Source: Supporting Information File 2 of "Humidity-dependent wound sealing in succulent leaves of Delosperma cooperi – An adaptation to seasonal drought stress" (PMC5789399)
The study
The authors cut leaves of living potted plants with a razor blade and follow leaf movement for 55 min at different relative air humidities or with liquid water on the wound. They also measure the anatomy and mechanics of the leaf tissues.

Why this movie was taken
It is the water-droplet condition. The upper side of an adult leaf was cut transversally, deep enough to reach the parenchyma, and a droplet was applied to the wound. Single side view in natural colour through a dissecting microscope; no fluorescent marker. The authors track three points, at the leaf base, close to the injury and at the tip; the black marks on the leaf probably correspond to these, but the paper does not say so. One image every 30 s; the printed clock runs from 0.0 to 51.5 min (caption: 55 min real time). No scale bar; leaves are about 3 mm in diameter.

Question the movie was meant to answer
With liquid water on the cut, does the leaf move, in which direction and when, and what happens to the wound and the droplet?

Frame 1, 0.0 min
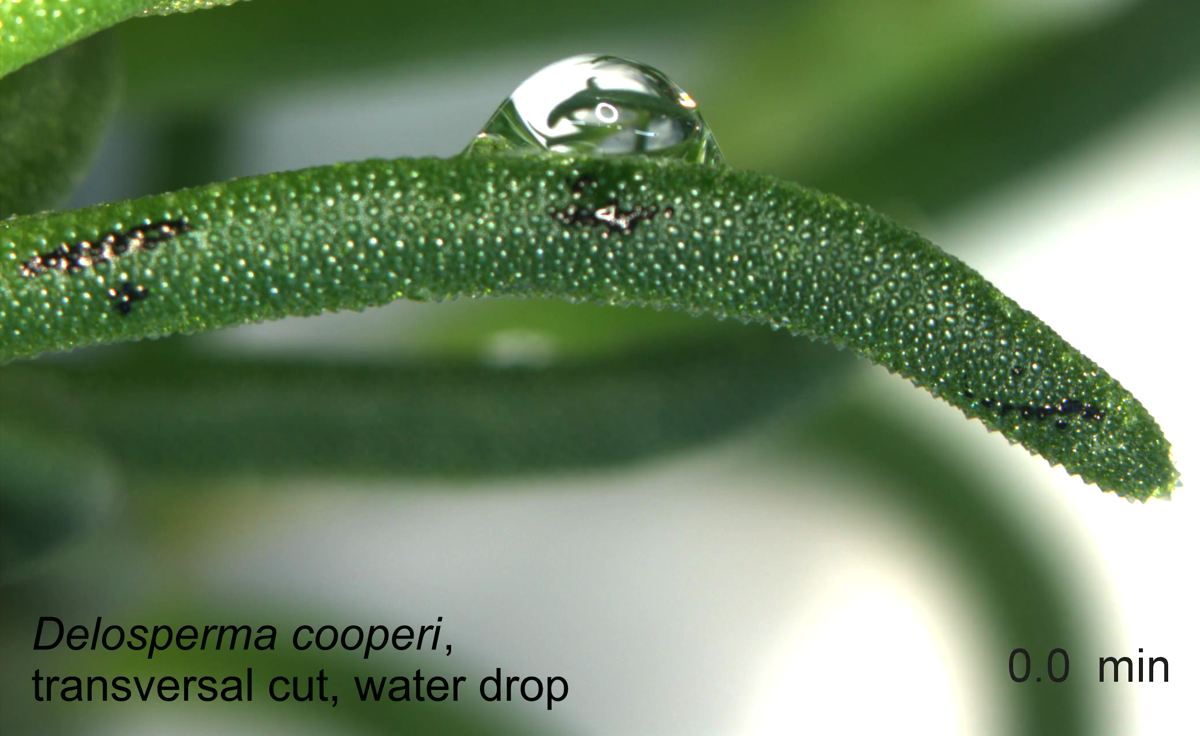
This succulent leaf is a pressurised water store. Soft, water-filled parenchyma lies inside green chlorenchyma, vascular bundles and an epidermis. Each surface bead is probably a bulging epidermal bladder cell; in profile these give the leaf margin its toothed outline. In turgid plant organs generally, swollen inner cells push outward while the outer layers and vascular strands resist, so shape reflects a balance of stresses. A transverse cut through the upper side breaks the tensioned skin there and opens the parenchyma to the outside.

In dry air, the exposed cells should lose water and shrink, which could pull the upper side together and bend the leaf toward the wound. The droplet tests this: it should stop evaporation at the cut and may supply water for exposed cells to absorb, so shrinkage could be prevented or even replaced by swelling, which would push the wound apart.

At the start, the leaf is firm and plump, its beads rounded, and it arches with its upper side convex, the tip hanging below the base. The frame cannot say how much of this curvature is natural and how much followed the cut. The droplet stands as a tall dome above the middle mark, hiding the wound, so its gape cannot be judged yet.

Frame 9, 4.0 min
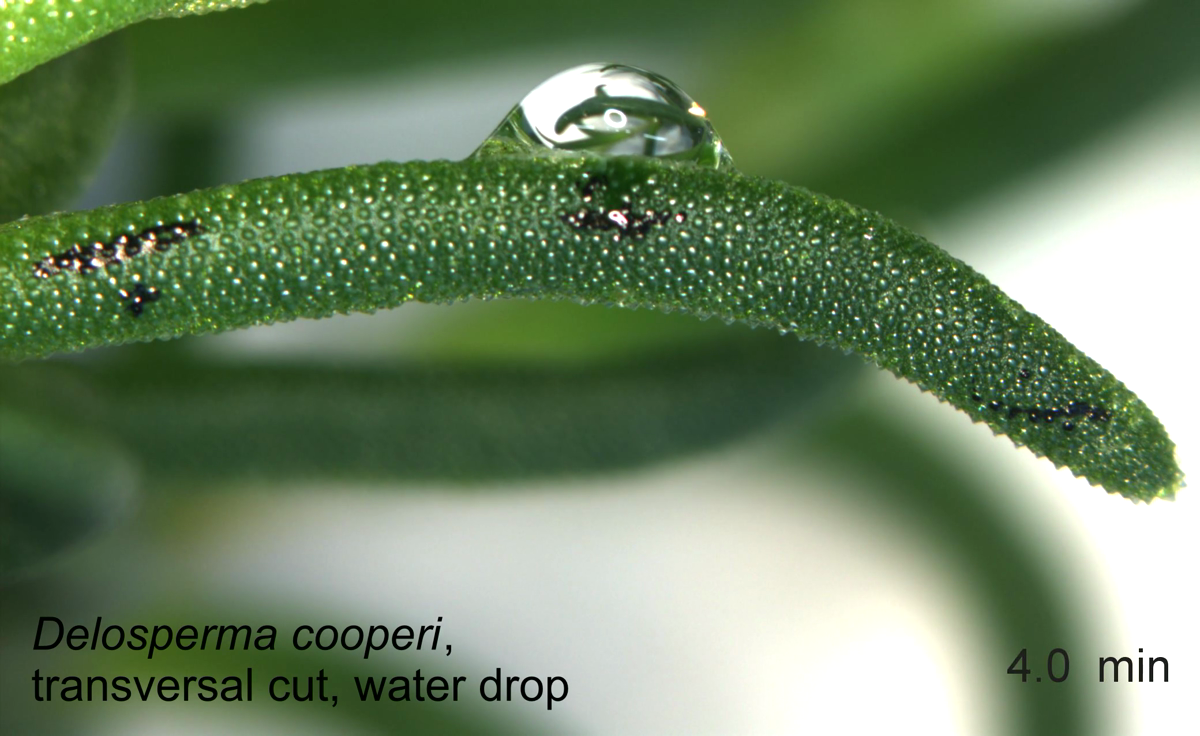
The cut leaf already responds slightly at the wound, although its tip hides it. Base, wound and tip all shift the same way and a neighbouring leaf shifts with them, so most of the motion is the shoot moving. Beneath that drift, bead rows on the upper flank spread by just under 1% across the cut, while rows lower down draw together, so the leaf beside the wound turns down by about a degree. The outer leaf straightens at the same time and appears about 1% shorter, so its tip shows no net turn away from the cut; a small swing in depth could add to this.

The wounded side is therefore not pulling together. Water can hardly have travelled far in four minutes, so release of stored stress is the likelier first cause: in this species a cut is known to open during the first 3 to 5 min as prestressed tissues relax (PMC7460835). Early uptake at the cut face could add to it. The surface beads stay rounded.

The droplet has become slightly lower while its footprint stays about as wide, so it is losing a little water from a pinned edge. Evaporation and uptake through the wound could both contribute. A blurred bright spot on the leaf behind fades away; if it was a small spilled drop, evaporation is already appreciable. The wound itself remains hidden.

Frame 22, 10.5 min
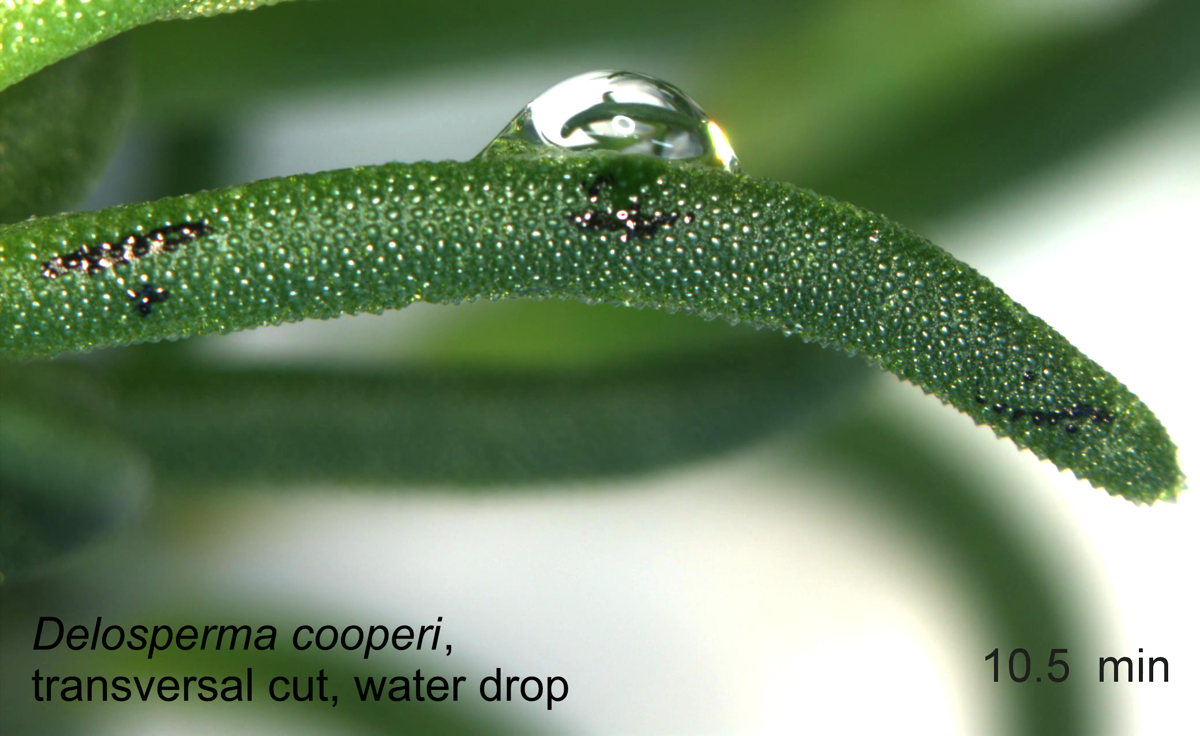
The wounded leaf has begun to bend slowly away from its cut. Base and wound marks still drift together toward the tip, and neighbouring leaves move too, so shoot movement is the larger part of what is seen. The tip lags this drift, and the outer leaf turns down by about half a degree relative to the wound. The change is larger at the cut itself: bead rows on the upper flank spread by nearly another 1% across it while lower rows close up, adding roughly 1.5 degrees of local turning. The outer leaf straightens a little further and appears to shorten, which conceals part of this bend at the tip. A slight tilt in depth may contribute, but tilt alone would not spread the upper rows and crowd the lower ones only at the cut.

The exposed parenchyma remains under water, so it should be protected from the drying expected to shrink it. The absence of any bend toward the cut fits this protection; the slow opening fits either swelling of the wetted cells or continued yielding of the tissues left under stress, and does not demonstrate uptake.

The droplet is now about a tenth lower than at the start over a nearly unchanged footprint, so gradual water loss from a pinned edge continues. Evaporation could explain it alone. Surface beads stay rounded, giving no sign of wilting.

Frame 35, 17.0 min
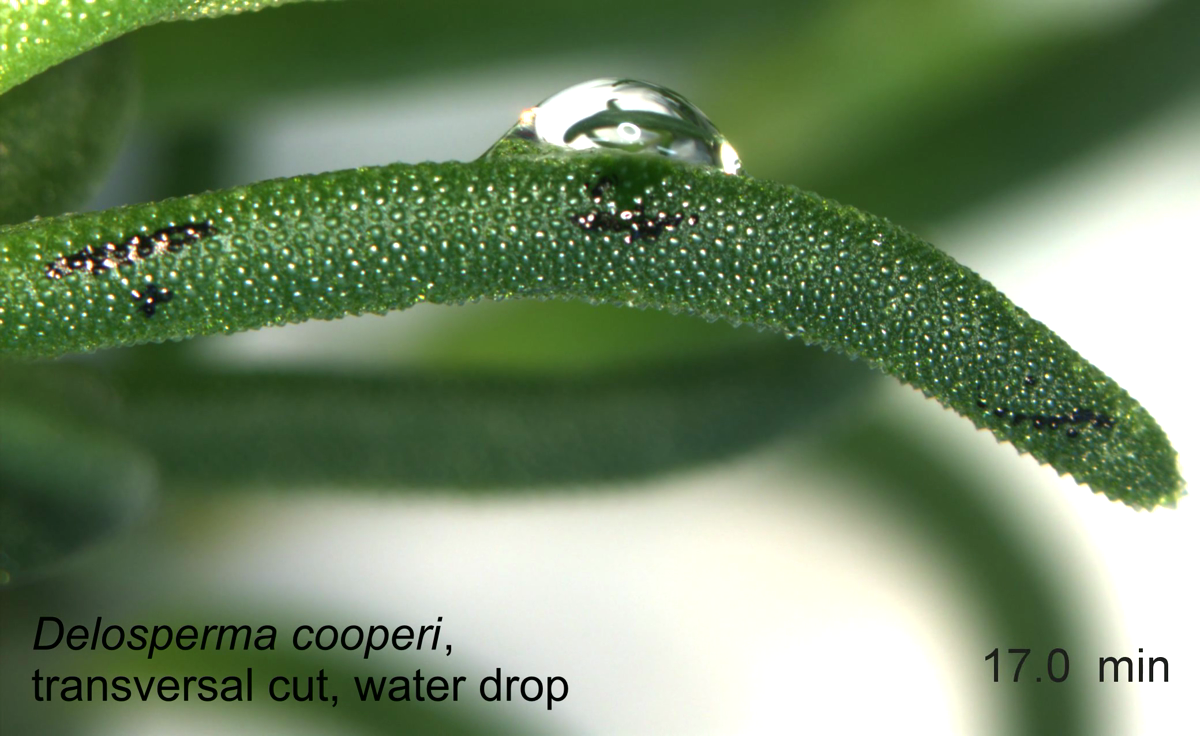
The leaf is still close to its starting shape, but the slight bend away from the cut has continued in the same direction. The base and wound marks shift together by about the same small amount, while the tip does not follow and sinks a little further. Relative to the wound, the outer part of the leaf has turned downward by roughly half a degree. Because the base-to-wound stretch barely changes, any bending probably lies at the cut or beyond it. A repeat of the earlier trend makes random jitter less likely, though slow twisting or sagging of the outer leaf remains possible.

This direction is opposite to that expected from drying and shrinkage on the wounded side. Exposed parenchyma may be absorbing water and swelling, or the cut upper skin may be yielding under internal pressure; the hidden wound cannot distinguish these. The droplet loses roughly another tenth of its height over an almost unchanged footprint, so it still covers the cut, but its loss does not separate uptake from evaporation.

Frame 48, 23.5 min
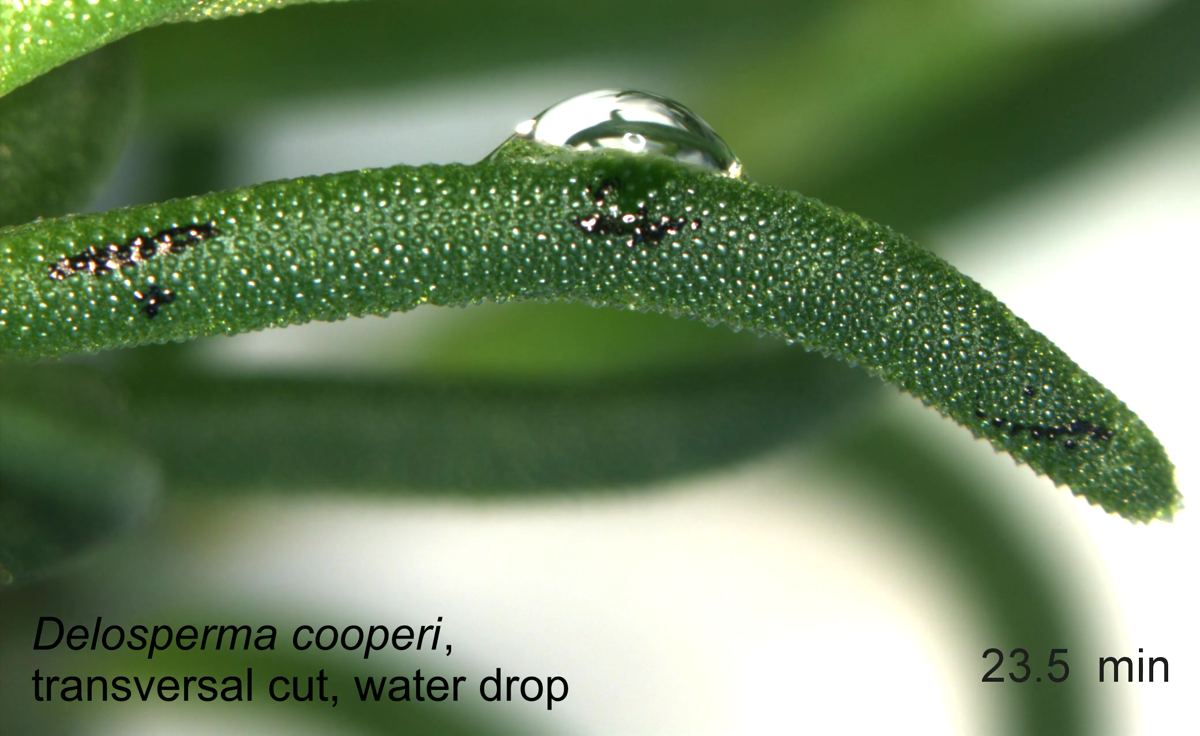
The wounded leaf is now bending more clearly away from its cut side. The base and wound regions make only the same tiny shift, while the tip sinks steadily and draws slightly back toward the base, so the outer leaf turns down by roughly another degree, about twice the previous step. Shoot drift would carry all three marks together. The tip mark and bead pattern keep their appearance, which makes twisting less likely as the main cause.

The upper side must be lengthening relative to the lower at or beyond the wound, the reverse of drying shrinkage. Probably the exposed parenchyma is taking up water osmotically and swelling, wedging the cut apart where the severed skin no longer restrains it. However, gravity alone could slowly open a cut on the tensile upper side of a hanging leaf.

The droplet loses roughly another tenth of its height over a pinned footprint. It still hides the wound, so neither swelling nor gaping is directly seen.

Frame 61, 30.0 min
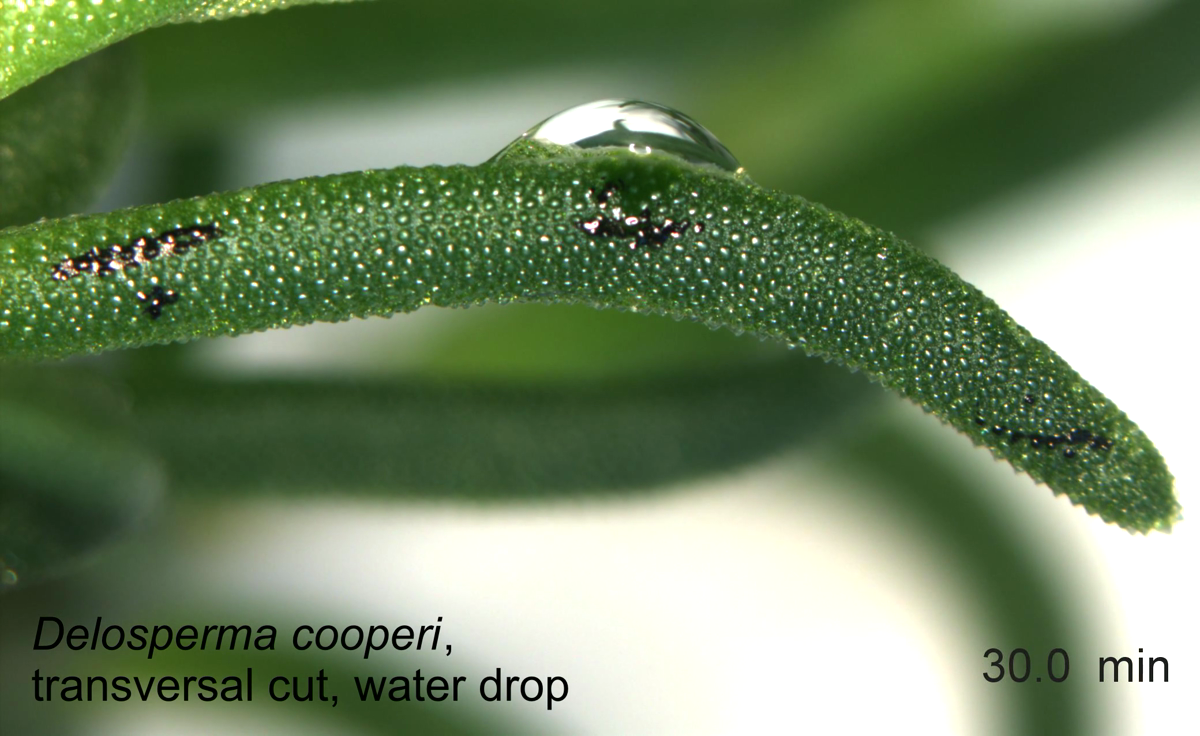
The leaf keeps bending away from its cut side at about the same pace, with the outer part turning down by roughly another degree. The tip sinks steadily while the base and wound marks barely shift and neighbouring leaves stay almost still, so whole-shoot motion no longer explains it. The displacement grows from the wound toward the tip, and the outer leaf keeps its shape, which suggests rotation about a hinge at or just beyond the cut rather than general curling or wilting.

Probably the wetted parenchyma is swelling into a cut that the skin no longer holds closed, while the intact lower tissues act as the hinge. Gradual movement over many minutes fits water passing through successive cell layers, but slow viscoelastic yielding under turgor or the leaf's own weight would look similar.

The droplet flattens a little more than before over nearly the same footprint. It still covers the wound, and its loss cannot be divided between uptake and evaporation.

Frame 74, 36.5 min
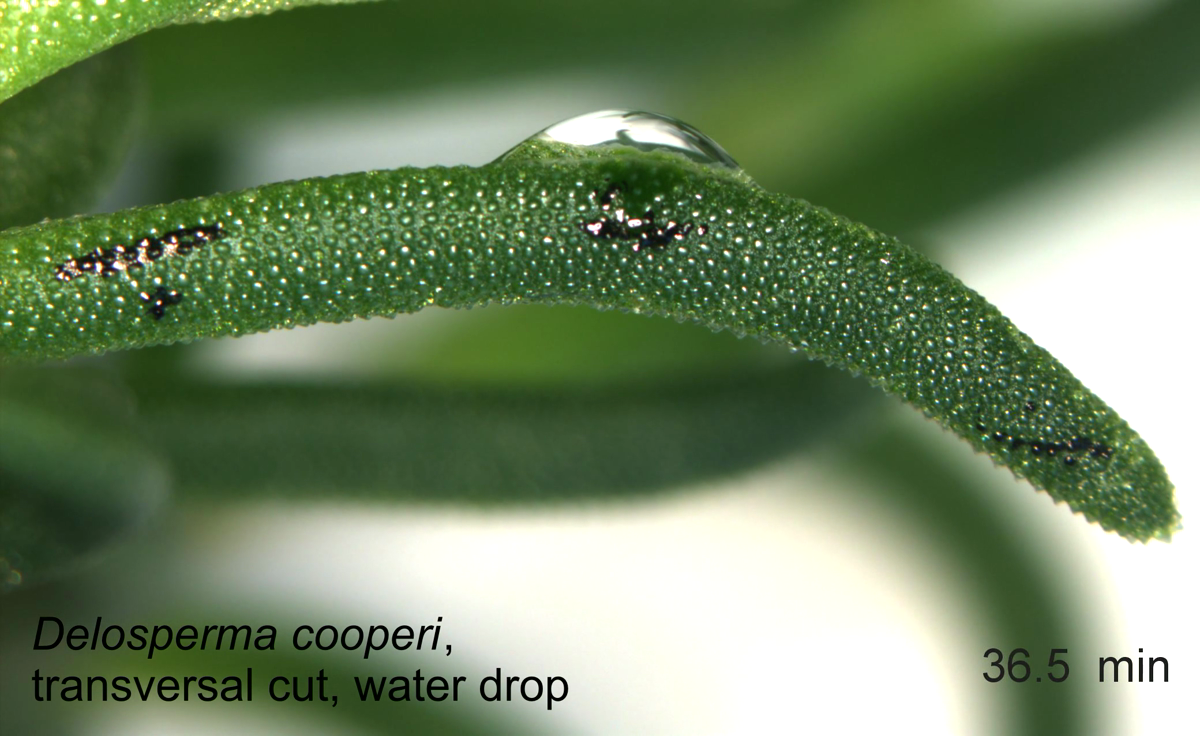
The wounded leaf goes on bending away from its cut side, and the pace neither surges nor clearly slows. The base and wound regions share a small shift toward the tip, and a neighbouring leaf moves similarly. The tip does not advance with them but sinks steadily, turning the outer leaf down by nearly another degree. Its straight outer portion and rounded surface beads persist, so the organ still appears to pivot near the cut while staying turgid.

Swelling of wetted parenchyma remains the likely drive: its vacuolar solutes would draw in water, and the severed skin cannot resist expansion along the upper side. The lack of any burst favours gradual water movement or slow wall yielding over sudden tearing, but turgor-driven creep or sagging under weight could still contribute.

The droplet loses a little more than a tenth of its remaining height over nearly the same footprint, the same absolute drop as in the previous interval. Its water therefore disappears without any visible surge in uptake, and evaporation could explain the loss. The clear part of the dome shrinks faster only because refracted images of the beaded skin rise within it.

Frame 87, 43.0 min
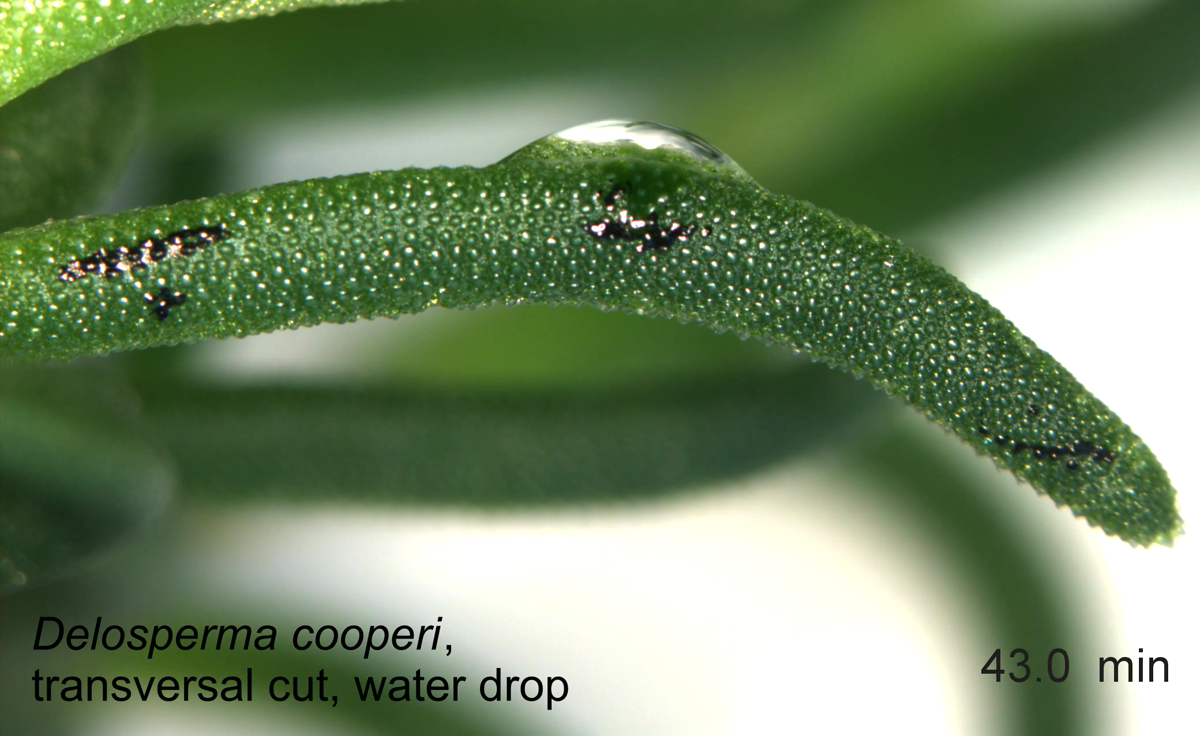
The wounded leaf keeps bending away from its cut, but more slowly: the outer leaf turns down by only about half a degree, against nearly a degree in each of the previous few intervals. Base, wound and tip all share a small shift toward the tip, and neighbouring leaves shift too, so shoot drift accounts for much of the motion. What remains is the tip sinking slightly relative to the wound.

Slowing would fit wetted parenchyma approaching a new balance, as uptake dilutes its solutes and raises turgor while the intact lower side resists further bending. Creep or sagging also slows as tissues settle, and one interval of so small a movement cannot establish a plateau.

The droplet loses roughly another sixth of its height with its edge still pinned. The thinning water still covers the cut, so drying has probably not begun there. Beaded epidermis shows through more of the dome, but refraction keeps the wound's gape unreadable. Surface beads remain rounded and the leaf turgid.

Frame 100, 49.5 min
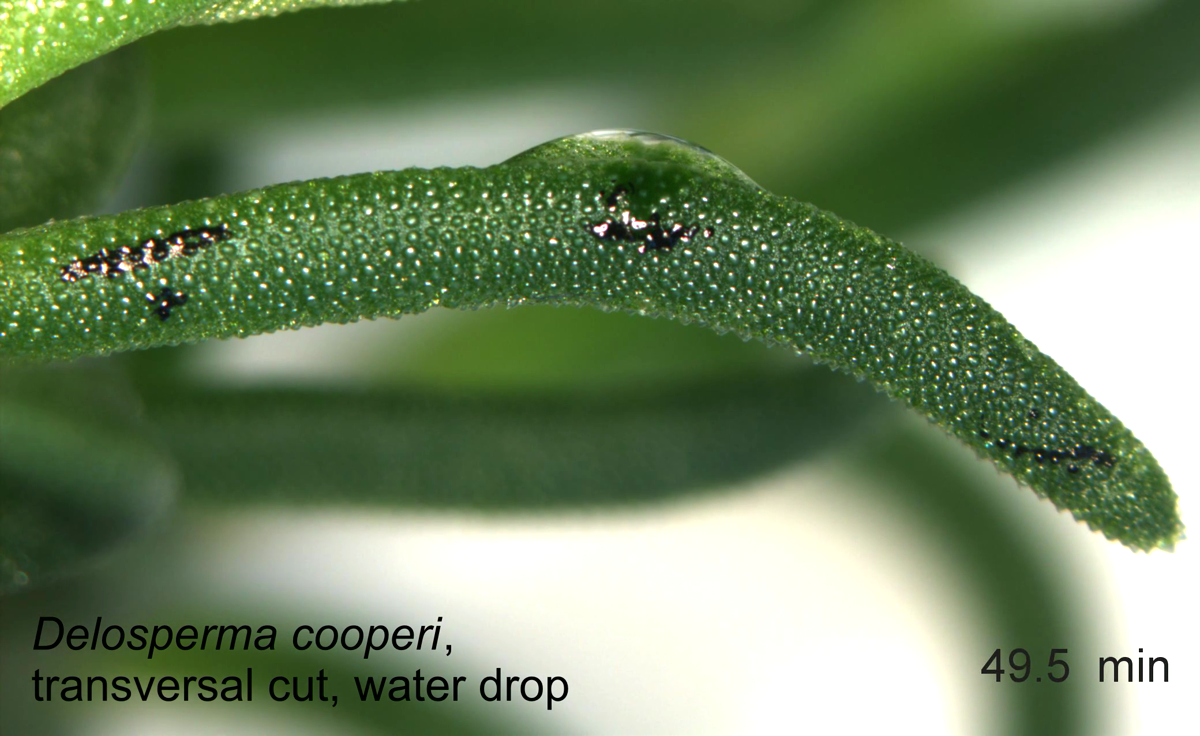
The wounded leaf keeps bending away from its cut at the same reduced pace. The tip sinks slightly while the base and wound regions share a tiny shift toward it, so the outer leaf turns down by about 0.4 degrees, as in the interval before and less than half the earlier rate. At the wound itself, bead rows on the flank no longer spread or close measurably, so the hinge is nearly at rest and what remains is small turning along the outer leaf. A second slow interval makes the slowing credible, but the leaf has not reached a proven plateau.

Because water still covers the wound, the slowing is unlikely to mean that the supply has run out. More likely, swollen parenchyma is nearing water balance while the lower tissues resist further bending; creep that is settling would look alike. Nor has the leaf turned back toward its cut, so there is no sign that drying shrinkage has begun.

The droplet loses roughly another sixth of its height over a pinned footprint. More beaded epidermis shows through the low cap, but refraction still hides whether the wound's upper edges gape or close. The surface beads remain rounded, so the leaf appears turgid.

